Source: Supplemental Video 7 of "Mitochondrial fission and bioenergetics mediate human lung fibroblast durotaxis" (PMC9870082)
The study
The authors culture primary human lung fibroblasts from donor lungs on polyacrylamide hydrogels coupled to collagen I. Some gels have a stiffness gradient made to resemble lung tissue. They ask how mitochondria and energy metabolism relate to migration along the gradient.

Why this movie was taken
It belongs to a set (Videos 4-7) tracking single fibroblasts on gradient gels with or without 2-deoxyglucose (glycolysis inhibitor) or oligomycin A (ATP synthase inhibitor). The caption gives only the number; from the order this is probably the oligomycin A movie, but that is not certain and it could be another condition of the set. Greyscale transmitted-light time-lapse, single panel, no fluorescent marker. The frames carry no clock; Video 1, the same kind of assay, covered 24 h, but the duration and frame interval here are not stated. The white bar at the bottom is presumably a scale bar; its length is not given. The direction of the stiffness gradient is not marked.

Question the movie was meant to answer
How does a single fibroblast behave on the gradient gel under this condition, and does it change position or shape over time?

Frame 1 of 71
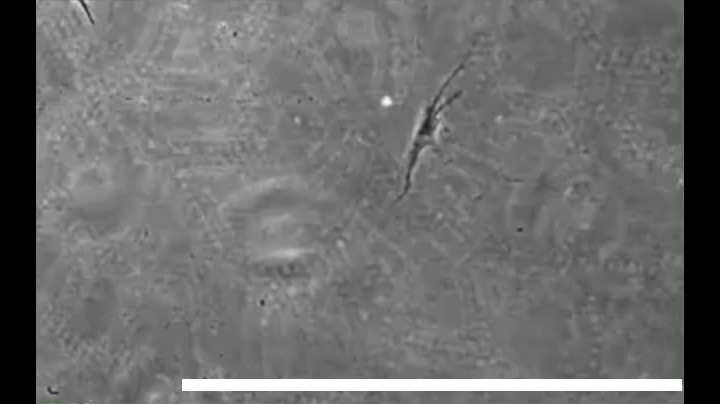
A primary human lung fibroblast sits on a collagen I-coated polyacrylamide gel and is already attached, spread and polarised along one axis. Fibroblasts grip collagen through integrins clustered in focal adhesions. Actin polymerisation pushes protrusions forward, and myosin II pulls on the adhesions, tests how stiff the gel is and retracts the rear. On a stiffness gradient, many fibroblasts drift toward the stiffer side (durotaxis). Both actin turnover and myosin use ATP, from glycolysis and from mitochondria. The experiment asks whether migration holds up when one supply is limited; if this is the oligomycin A movie, ATP synthase is blocked and glycolysis must carry the load.

The cell is spindle-shaped, with a thick central body that probably holds the nucleus. One end forks into a long, thin process and a shorter branch, while the other tapers to a single tail; a small spur or flap leaves the flank. That shape suggests adhesions at several tips and tension along the long axis, though unlabelled optics show neither directly. The forked end might be the front, but a single frame cannot separate an advancing protrusion from a stretched, retracting tail. The cell has no close neighbours, so contact with other cells should influence it little for now.

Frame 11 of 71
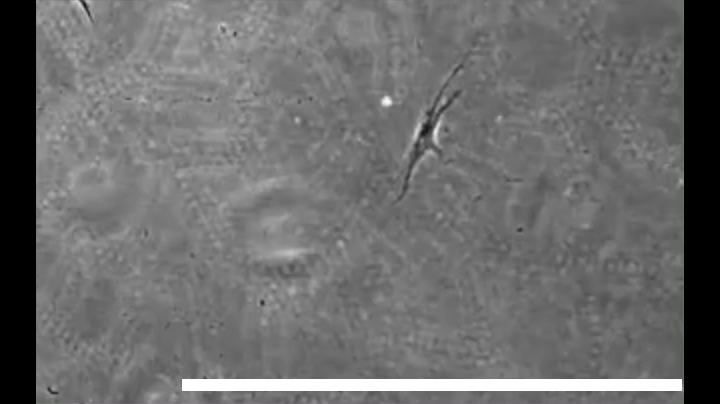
The fibroblast remodels one flank without moving: the long process and the tail keep their tips in the same places, and the thick body has hardly shifted. Its actin is therefore probably being rearranged while adhesions at both ends hold.

The vague flap on the flank sharpens into a short, pointed side process. The shorter branch becomes thicker and more distinct with its tip almost unchanged, so it gains bulk more than length. Between these two processes, the cell edge becomes a smooth, inward-curving arc. Adherent cells often form such edges when myosin-driven tension pulls in the membrane and cortex between two anchored points, so the side process may have a new or strengthened adhesion at its tip. Thickening or partial lifting of the edge could also brighten its outline.

Whatever the treatment, the cell still has enough ATP to reshape locally. It has not yet chosen a clear front or turned this activity into net migration.

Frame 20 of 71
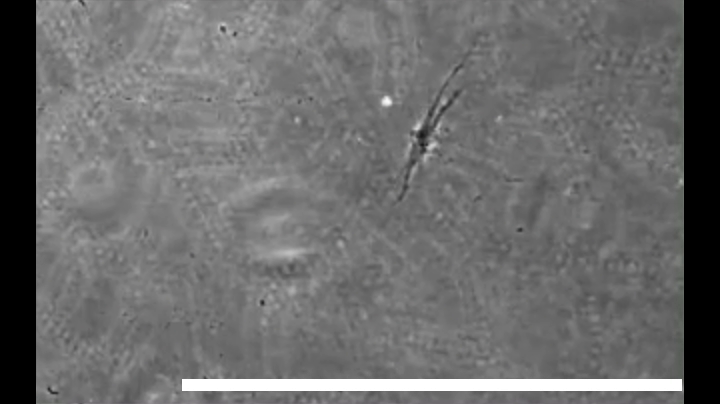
The fibroblast gives up its side process and draws the material into its body, while its ends stay put. The process is still straight and distinct until about frame 15, then gone by frame 17, so its loss is abrupt compared with its slow build-up. Most likely its tip adhesion let go and myosin II pulled it in. The inward-curving edge disappears at the same time, which supports the earlier idea that it was strung under tension between two anchored points.

The body then becomes darker and more compact, its bulk shifted slightly toward the tail. Small irregular bumps appear on both flanks, including a new knob opposite the lost process. These could be short actin-driven ruffles or pressure-driven blebs of a contracting cortex; these optics cannot tell which.

The long process, the branch and the tail keep their tips in place, so the cell is contracting and reshaping locally rather than migrating.

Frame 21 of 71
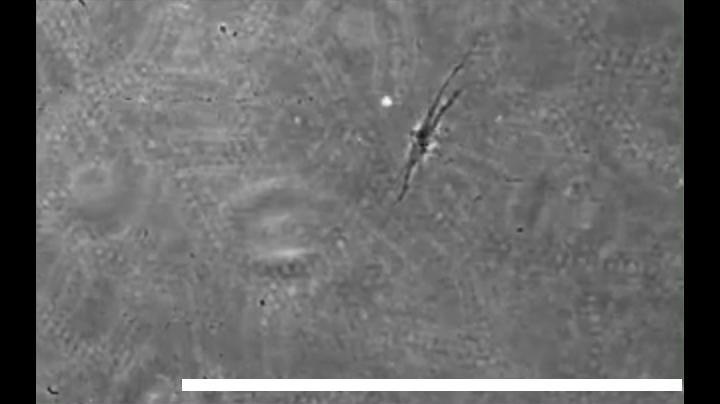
The fibroblast shows no new behaviour here, because this is the same picture of the cell held for another frame: the long process, branch, tail, compact body, knob and flank bumps all match down to fine detail. So far the cell has changed clearly only at frames 5, 9, 13, 17 and 20, so each picture seems to be held for about three or four frames.

The stillness is therefore no evidence that the contraction has stalled or that adhesions are holding. It also cannot tell ruffles from blebs, which in other cells are usually drawn back within one to two minutes (PMC4632591), since no real time need have passed. The cell's last known state stands: the side process is lost, the body is contracted, and both ends are still in place.

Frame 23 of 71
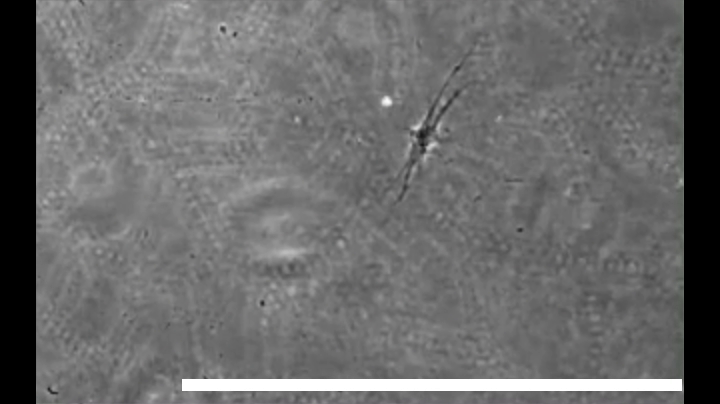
The fibroblast still shows no clear new behaviour: the body, knob, flank bumps, long process and tail are those of frame 20. A fine curved line beyond the branch tip and a faint strand beside the tail look like new protrusions, but they sharpen in the same frame as the gel texture across the whole field, so a refresh of the video's fine detail can explain them.

The line beyond the branch was already weakly visible before this frame. It could be a very thin process lying on the collagen or part of the surface pattern. The strand beside the tail is still barely above the texture around it. Neither can be counted as actin-driven protrusion on this evidence.

The persistence of the knob and bumps again says nothing about their lifetime, because the picture of the cell has not advanced. The cell remains contracted between ends that have kept their places, with no net migration.

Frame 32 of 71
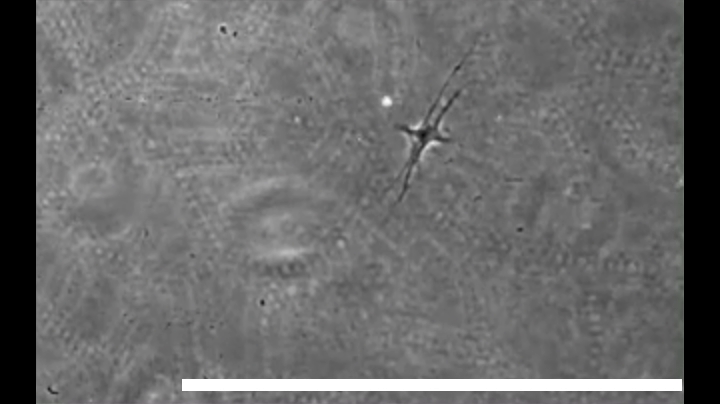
The fibroblast now extends processes sideways from its body, turning from a compact spindle into a four-armed star in two steps, at frames 25 and 29. The knob draws out into a pointed arm at the first step and lengthens at the second. A second arm starts faintly at frame 25 on the opposite flank, near the lost side process, and is distinct by frame 29. A knob that becomes a stable arm fits actin-driven protrusion better than a bleb.

The bumpy flanks smooth into inward curves between the arms and the long axis. As before, this suggests that new adhesions at the arm tips hold against myosin-driven tension, with the body probably respreading after its contraction.

A thin strand beside the tail also becomes clear at frame 25 and stays. It may be a second tail process, or the tail splitting as a thin sheet between two adhesions draws in. The long process and tail hold their tips. Pulling in opposed directions may largely cancel out: the cell is active, with enough ATP to build and tension new arms, yet its body has barely moved.

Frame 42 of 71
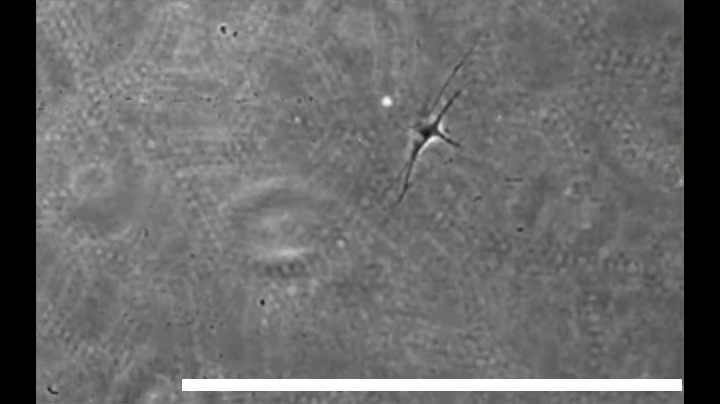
The fibroblast first lengthens both side arms, at frame 33, then begins to give one of them up. The arm on the branch side keeps its gain. The opposite arm is thick and at its longest at frame 33, thins and shortens at frame 37, and is a faint strand by frame 40. The body has shifted slightly toward the fork and the surviving arm, and the curved edge between that arm and the tail is now one long arc, as expected if both ends stay anchored under tension.

Most likely the adhesions of the losing arm weakened and its cytoplasm drained back into the body, though a flattened remnant would also look faint. The long process thins near its base while its far part stays in place, and the branch becomes the main link to the body. By frame 40 a small dark wedge lies in the angle between the long process and the losing arm, so that flank may be redistributing material rather than simply emptying.

This is the first hint of asymmetry, but the shift is only a few percent of the cell's length. With the tail and the long process still anchored, it is a recentring rather than migration. The gradient is unmarked, so the bias cannot be called durotaxis.

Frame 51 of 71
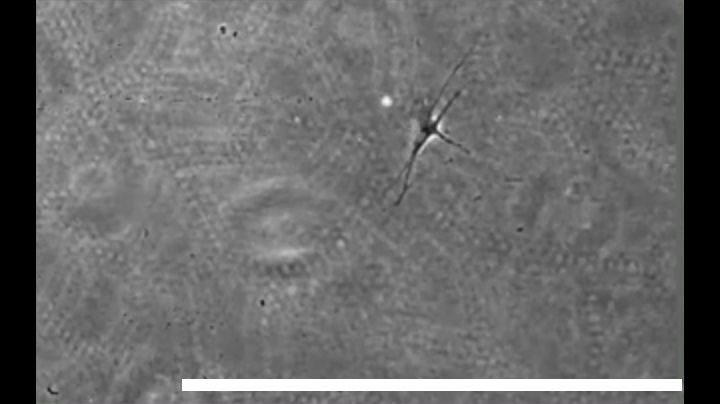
The fibroblast pushes on both flanks at once, in different forms. The last strand of the opposite arm can no longer be followed at frame 44, but the same flank spreads again: a faint fan appears beside the base of the long process at frame 44, with a pair of small spots at its outer edge by frame 49. A thin lamella growing there would give this look, though low contrast leaves its extent uncertain. The cell has therefore replaced an arm on that flank rather than abandoned it.

The surviving arm lengthens by roughly half in two similar steps, at frames 44 and 49. It becomes slender and slightly beaded, as expected if actin-driven protrusion and new collagen contacts advance its tip while only a little cytoplasm follows.

The dark core of the body becomes narrower, so some of its material may have spread into the fan and the arm, though contraction or rounding upward could also shrink its outline. The body creeps a little toward the fork, while the branch and long process keep their tips and the tail end thickens slightly outward. The older adhesions have not released to allow migration.

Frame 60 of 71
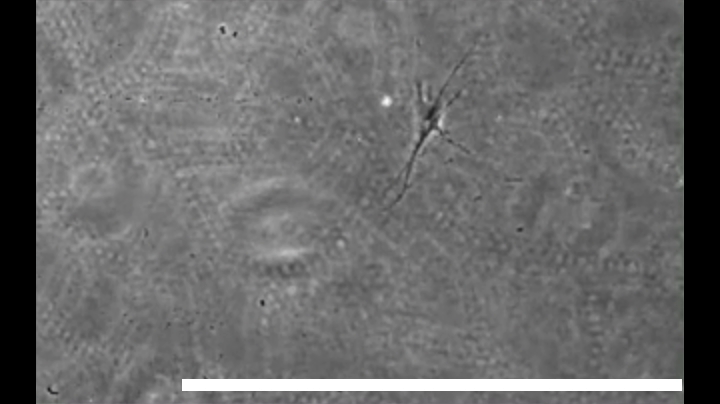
The fibroblast builds up the flank where the fan lay and moves its body toward the fork, its fastest advance so far: by frame 59 the bulk has moved about a tenth of the cell's length since frame 49. The paired spots sharpen at frame 53 and grow into two finger-like processes beside the long process at frames 57 and 59. A faint edge running from them toward the tail suggests a thin lamella, with the fingers perhaps its thickened ribs or ruffles. Actin polymerisation probably drives this, though new adhesions cannot be seen.

The body lengthens toward the base of the long process and fills part of the fork, with the largest step at frame 57. Meanwhile the opposite arm and the branch thin near their bases but keep their tips, so cytoplasm has probably been drawn out of them while old adhesions hold. The tail gains a fine, short extension at frame 53, so the rear is not letting go.

The cell still has enough ATP for renewed protrusion. Its body is now advancing, but without rear release it stretches the tail side instead of carrying the whole cell forward.

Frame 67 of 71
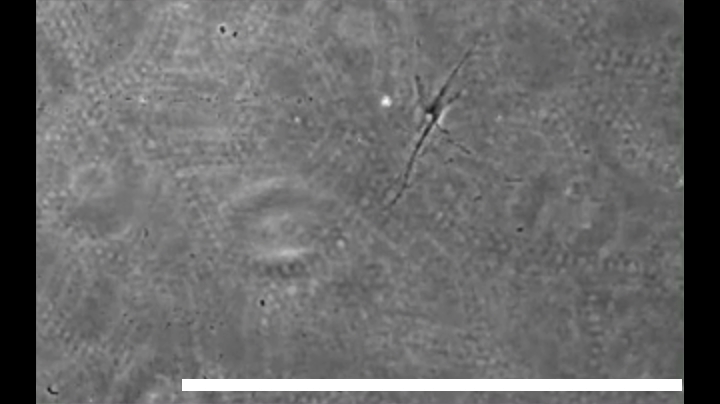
The fibroblast pulls its spread flank back in and concentrates its bulk along the long axis. Of the two finger-like processes, the inner one is gone by frame 63, while the outer persists as a single slanting arm now joined more clearly to the body. The faint lamella edge behind them fades too. Probably the sheet between them was withdrawn and its remaining adhesion now holds the arm, so those fingers were mostly transient exploration.

On the opposite flank, the older arm is reduced to a short basal stub and a detached-looking outer strand whose tip has not moved. Its cytoplasm has probably drained back, leaving a thin tether or a remnant stuck to the collagen; a link too fine to resolve remains possible.

The body narrows on its tail side, while the base of the long process thickens and darkens, suggesting that material moves that way. The tail still holds its tip, so this is more redistribution than migration.

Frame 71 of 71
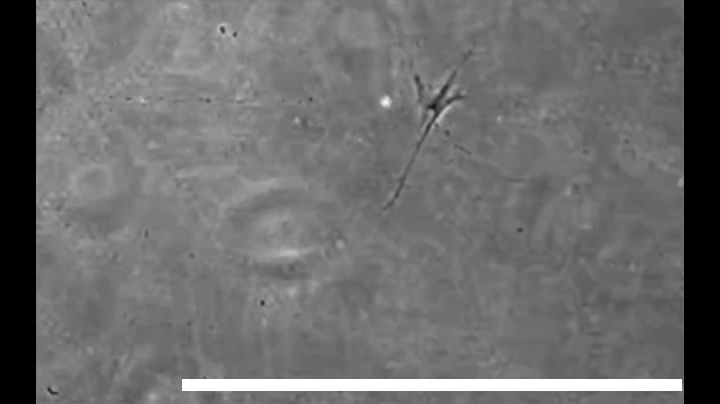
The fibroblast shifts its bulk a little further toward the forked end and refills its branch. The branch turns from a thin, broken line into a thick, continuous, curved process along nearly the same path, its tip displaced only slightly. The body broadens into the fork and the tail now looks thin and straight but keeps its tip, so cytoplasm has probably moved forkward while the tail stays anchored under tension. The far end of the long process is still faintly visible, so its apparent shortening is uncertain.

On the flank, the older arm's stub shrinks to a spur and only the outer strand remains beyond it. This fits a retracted arm that left an adherent remnant. However, the frame renders faint detail more coarsely than those before it, so a thin tether, and the strand beside the tail, may simply be lost from view.

Across the movie, the body first slips tailward by about 6% of the cell's length, by frame 20. It then moves steadily forkward by about a fifth from frame 33 to the end, for a net shift of about one seventh. The cell can power protrusion, contraction and this slow advance, but without rear release it does not migrate as a whole. Nothing here shows that the treatment is the cause.

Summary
A fibroblast pushes out protrusions by actin polymerisation, anchors them to collagen through integrin adhesions, and pulls on them with myosin II. It migrates when front adhesions hold and rear ones release. Here the cell starts as a spindle with a forked end and a tail. It sharpens a side process by frame 9, loses it at frame 17 and contracts into a compact, bumpy body by frame 20. It then extends opposed side arms at frames 25-29, becoming a four-armed star, and both arms lengthen at frame 33. One arm is withdrawn between frames 37 and 44 while the other lengthens at frames 44 and 49. The flank that lost its arm spreads again from about frame 44, and grows fingers at frames 57-59. From frame 63 one finger and most of the long arm go, and the bulk moves into the fork above a thin, straight tail. The end tips stay nearly fixed throughout. The movie holds each picture for about four frames and contains only about 19 different ones, so fast events are missed. Molecular roles are inferred from other work, and real times are unknown.

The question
The movie answers this partly. The fibroblast changes shape repeatedly but does not relocate as a whole. Its body slips tailward by about 6% of the cell's length by frame 20, then moves steadily toward the fork by about a fifth from frame 33 to the end, fastest at frames 49-63. The net shift is about one seventh, while the tail stays anchored and even reaches slightly farther out. This is a slow, directed advance of the body within a spread footprint, without the rear release that would make it migration. The cell still powers protrusion and contraction, so any energy limitation did not stop these. In the same set, the cell of Video 4 travels more than one cell length and that of Video 6 more than half of one, bringing their rears along, while the cell of Video 5 barely moves. Their treatments are not stated to us, so they do not serve as controls. With one cell, an uncertain treatment and an unmarked gradient and time scale, the movie cannot show whether inhibition caused the poor migration.

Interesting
1. The fibroblast empties and refills its branch along nearly the same path (frames 57-71). Long-lived adhesions may preserve a route for regrowth. The refilling is fairly clear, though it rests on the last picture alone; the adhesion role is a guess. Imaging paxillin with a cytoplasmic dye would test it.

2. One flank grows a single narrow arm while the other, having lost its arm, spreads as a faint fan and then fingers (frames 44-59). The two overlap, so this is not a simple alternation; the flanks may share actin, membrane or Rac activity, or act independently. Confidence is low; a Rac biosensor and many tracked cells, with and without inhibitors, would help.

3. The retracting arm seems to leave a strand on its former path (frames 63-71), perhaps a retraction fibre, as migrating cells are known to leave in their wake (PMC9786993). Confidence is low to moderate, as the last frame loses faint detail and a tether too thin to resolve remains possible. A nearby dot is not part of it, since it is there from the first frame. A membrane dye and integrin staining would tell.

